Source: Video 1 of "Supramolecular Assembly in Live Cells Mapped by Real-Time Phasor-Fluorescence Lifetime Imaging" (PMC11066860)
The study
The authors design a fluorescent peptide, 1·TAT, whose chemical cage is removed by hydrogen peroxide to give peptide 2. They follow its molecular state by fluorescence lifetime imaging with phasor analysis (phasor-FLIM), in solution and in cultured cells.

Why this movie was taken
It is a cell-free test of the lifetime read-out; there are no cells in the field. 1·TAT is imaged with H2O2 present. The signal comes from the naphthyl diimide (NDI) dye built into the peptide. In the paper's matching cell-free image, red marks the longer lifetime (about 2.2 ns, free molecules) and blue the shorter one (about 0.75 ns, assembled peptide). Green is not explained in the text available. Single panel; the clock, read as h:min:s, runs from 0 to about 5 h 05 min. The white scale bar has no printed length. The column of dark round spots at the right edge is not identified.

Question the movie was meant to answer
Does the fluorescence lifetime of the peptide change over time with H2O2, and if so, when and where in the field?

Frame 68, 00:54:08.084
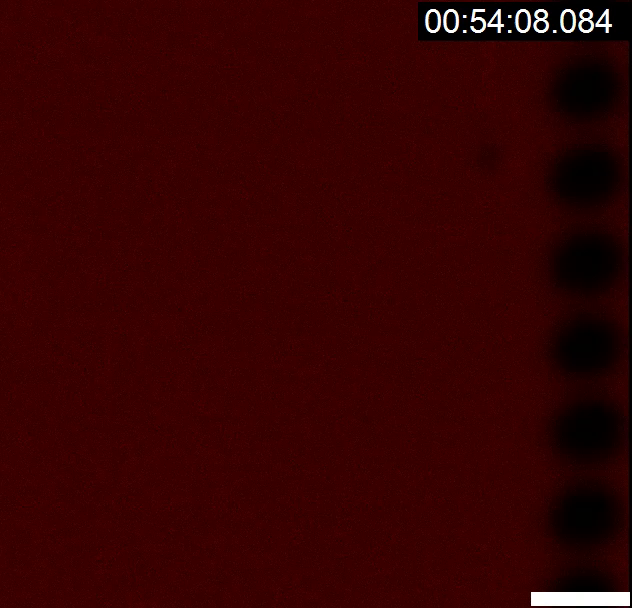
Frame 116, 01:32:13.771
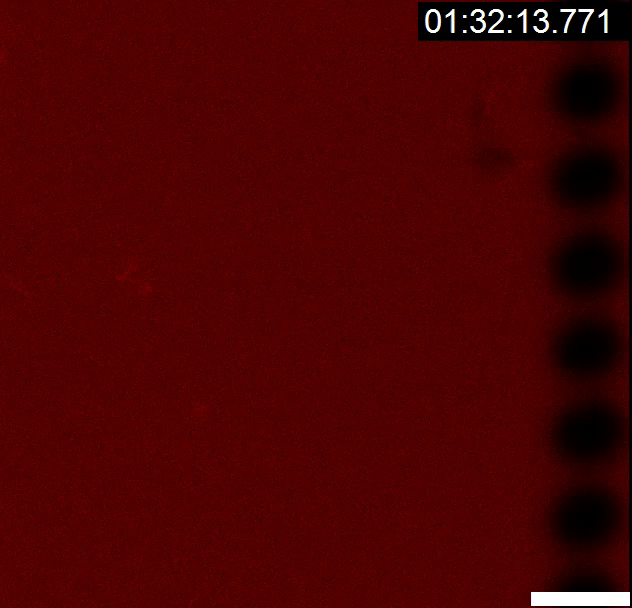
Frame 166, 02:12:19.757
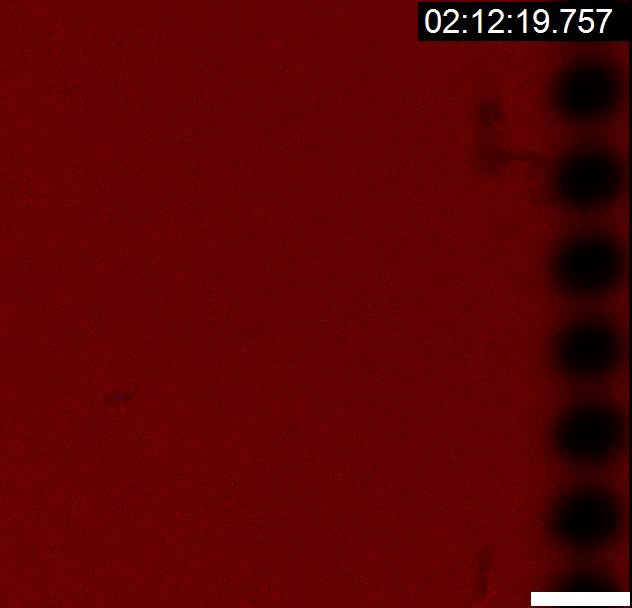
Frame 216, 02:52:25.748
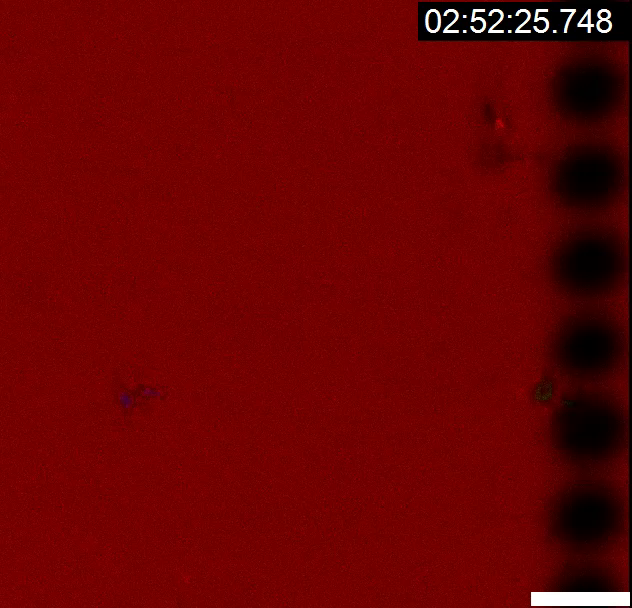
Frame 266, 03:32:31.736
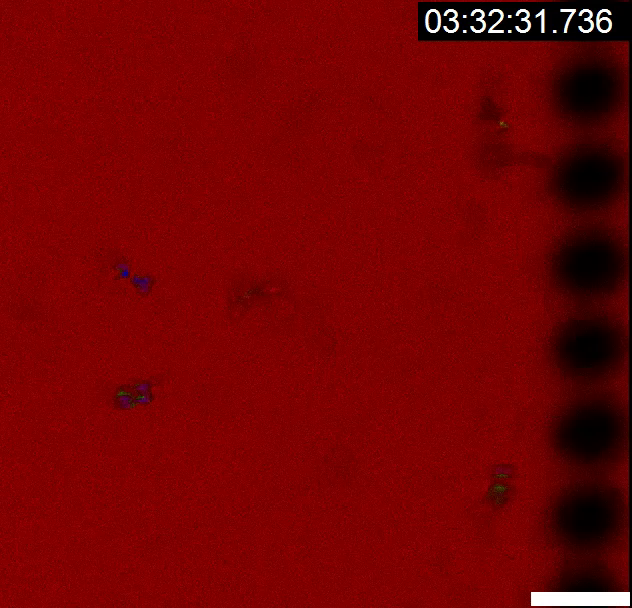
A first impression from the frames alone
Sites go dim before short-lifetime signal appears: a possible dark intermediate. Seen: the same order recurs at separate sites. The site beside the row is dim from about 22 min and gains area-wide short-lifetime signal only after about 4 h. The first aggregate is a dim mark at about 2 h 02 min, just before weak short-lifetime signal. The mid-solution clump is dim at 3 h 32 min, then carries short lifetime by 3 h 46 min and becomes a rod. A lower patch is dim from about 3 h 40 min and turns short-lifetime at 4 h 42 to 4 h 44 min. Inference: peptide may first collect in a strongly quenched or disordered state whose few photons are outshone by free peptide, then order into a packed state that emits at 0.75 ns. The simpler reading is a shadow from aggregate above or below the focal plane that later settles into focus; the abrupt last switch favours it. The delays differ greatly, from minutes to hours, so one maturation rate does not fit all sites.

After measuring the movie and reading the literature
Few dim patches precede colour; cause unproven
In one cell-free movie, only 5 of 28 new coloured spots were dim for at least two images beforehand, so dimness is not a general first step of assembly; out-of-focus material is the likelier cause of the dim patches, but the movie has no depth data to prove it.

The test that would decide the cause, a lifetime z-stack or transmitted light at a dim patch, cannot be run on this file. A substitute, edge sharpness, came out against my reading: dim patches are not clearly blurrier than coloured aggregates (6.3 vs 6.0 px; 9.3 vs 8.2 px; 4.3 vs 5.3 px). The cause is therefore inferred.

What is seen is a count in one movie. Of 28 new coloured blobs, 19 had no dim forerunner and 5 had two or more dim acquisitions. Forty-one dim blobs were never near colour, 33 seen once only and some possibly noise. Dimness before short-lifetime signal is thus not the rule here.

Of the four sites named, two have a long dim phase. The row blob darkened to about 0.74 of its surroundings over an hour, then stayed flat until colour at about 4 h 24 min. The lower patch was dim for about 66 min. The first aggregate carried weak blue within minutes. The mid-solution clump was not dim at its later footprints one acquisition before colour.

The two long cases differ. At the row, colour came 2.4 um off centre, 95% of it outside the darkest tenth of the old patch, which never coloured. That is not conversion in place. At the lower patch, a sharp aggregate appeared within one acquisition after the patch had faded, also 2.4 um off, but 44% of the old dim core became coloured, and weak blue had risen at the dim position beforehand. Maturation in place is not excluded there. The first aggregate and the clump grow gradually, so settling into focus does not explain everything.

I favour material outside the focal plane that displaces or shades free peptide, about 60%. A dark intermediate gets about 12%. Trapped debris or a deposit may be the right account of the row blob. Source Fig. 4 labels intermediates green in cells and shows the first marked site bright, which speaks against a dark one, though in cells. Excluded photons may blacken aggregate rims; dim patches show no drop-outs.

Supplementary Fig. 44 shows the dim patches without comment. The nearest opened paper, PMC10884809, reports black regions early in lysozyme fibril formation. What is left as new is small: two sites in one movie, dim for about 1 h and 4 h before colour, cause untested. Observation partly confirmed; dark intermediate not supported; probably optical.

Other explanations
(a) Poorly emitting peptide state that later orders in place: about 12%. For: two long dim phases, mostly without blue above control; the lower-patch overlap and its rising blue. Against: 19 of 28 births without dimming, no conversion in the row core, and source Fig. 4, which in cells labels intermediates GREEN and shows the first marked site bright, not dark. Summed display signal is 0.83-0.89 of background in dim patches and 0.83-0.90 in finished aggregates, so it does not separate the two; channel gains are unknown.
(b) Fixed debris, bubble or deposit beside the row: about 20% as the right account of the row blob in particular. For: no blue above control for hours, flat depth, unchanged core and arm. It does not explain the moving patches.
(c) Phasor exclusion: Methods exclude photons outside the chosen phasors. About 8% for dim patches; plausible for black rims. Dim patches: fine-scale SD 3.1-3.6, control 3.3-3.4, no drop-outs; rims: SD 10-13, drop-outs 0.24-0.45%. Compression may hide small drop-outs; rim SD also includes steep edges.
(d) Noise or early low brightness: rejected for the row blob and lower patch; possible for single-acquisition blobs, so the 41 is an upper bound.

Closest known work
Nearest opened: PMC10884809 (passages), phasor-FLIM of thioflavin T in lysozyme fibrils; black non-fluorescent regions early, gone by 37 min. Same: dark areas before bright fibrils under lifetime imaging. Differs: external dye and protein, and no order site by site in the passages read. PMC11066860 (source, passages): lifetime shift with assembly, no dim forerunners. PMC6168557 (passages): absorbing matter shadows excitation and emission in light-sheet imaging; same physical cause as the favoured reading, different microscope. PMC10901743 (passages): supramolecular fibrils phase-separate into tactoids; no dark lifetime state in the passages read. PMC12224938 (passages): lifetime change of a mitochondrial dye during peptide assembly. PMC5975828: not opened, abstract only. Left as new: only that 2 named sites in one movie were dim for about 1 h and 4 h before colour, with cause untested.

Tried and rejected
Phase correlation for drift gave about zero and was not trusted; row-spot centroids moved about 5 px in x and up to 10 px in y, partly from changing contrast. Early low brightness as the cause of the row blob's late appearance: rejected. Phasor drop-outs: absent in dim patches, present at rims. Edge sharpness as proof of defocus: negative. My earlier claim that both long cases fail as conversion in place is withdrawn for the lower patch (44% overlap). My reading of its early blue as proof of approach to focus is withdrawn; maturation predicts it too. Track linking merged parts; the footprint census is used.

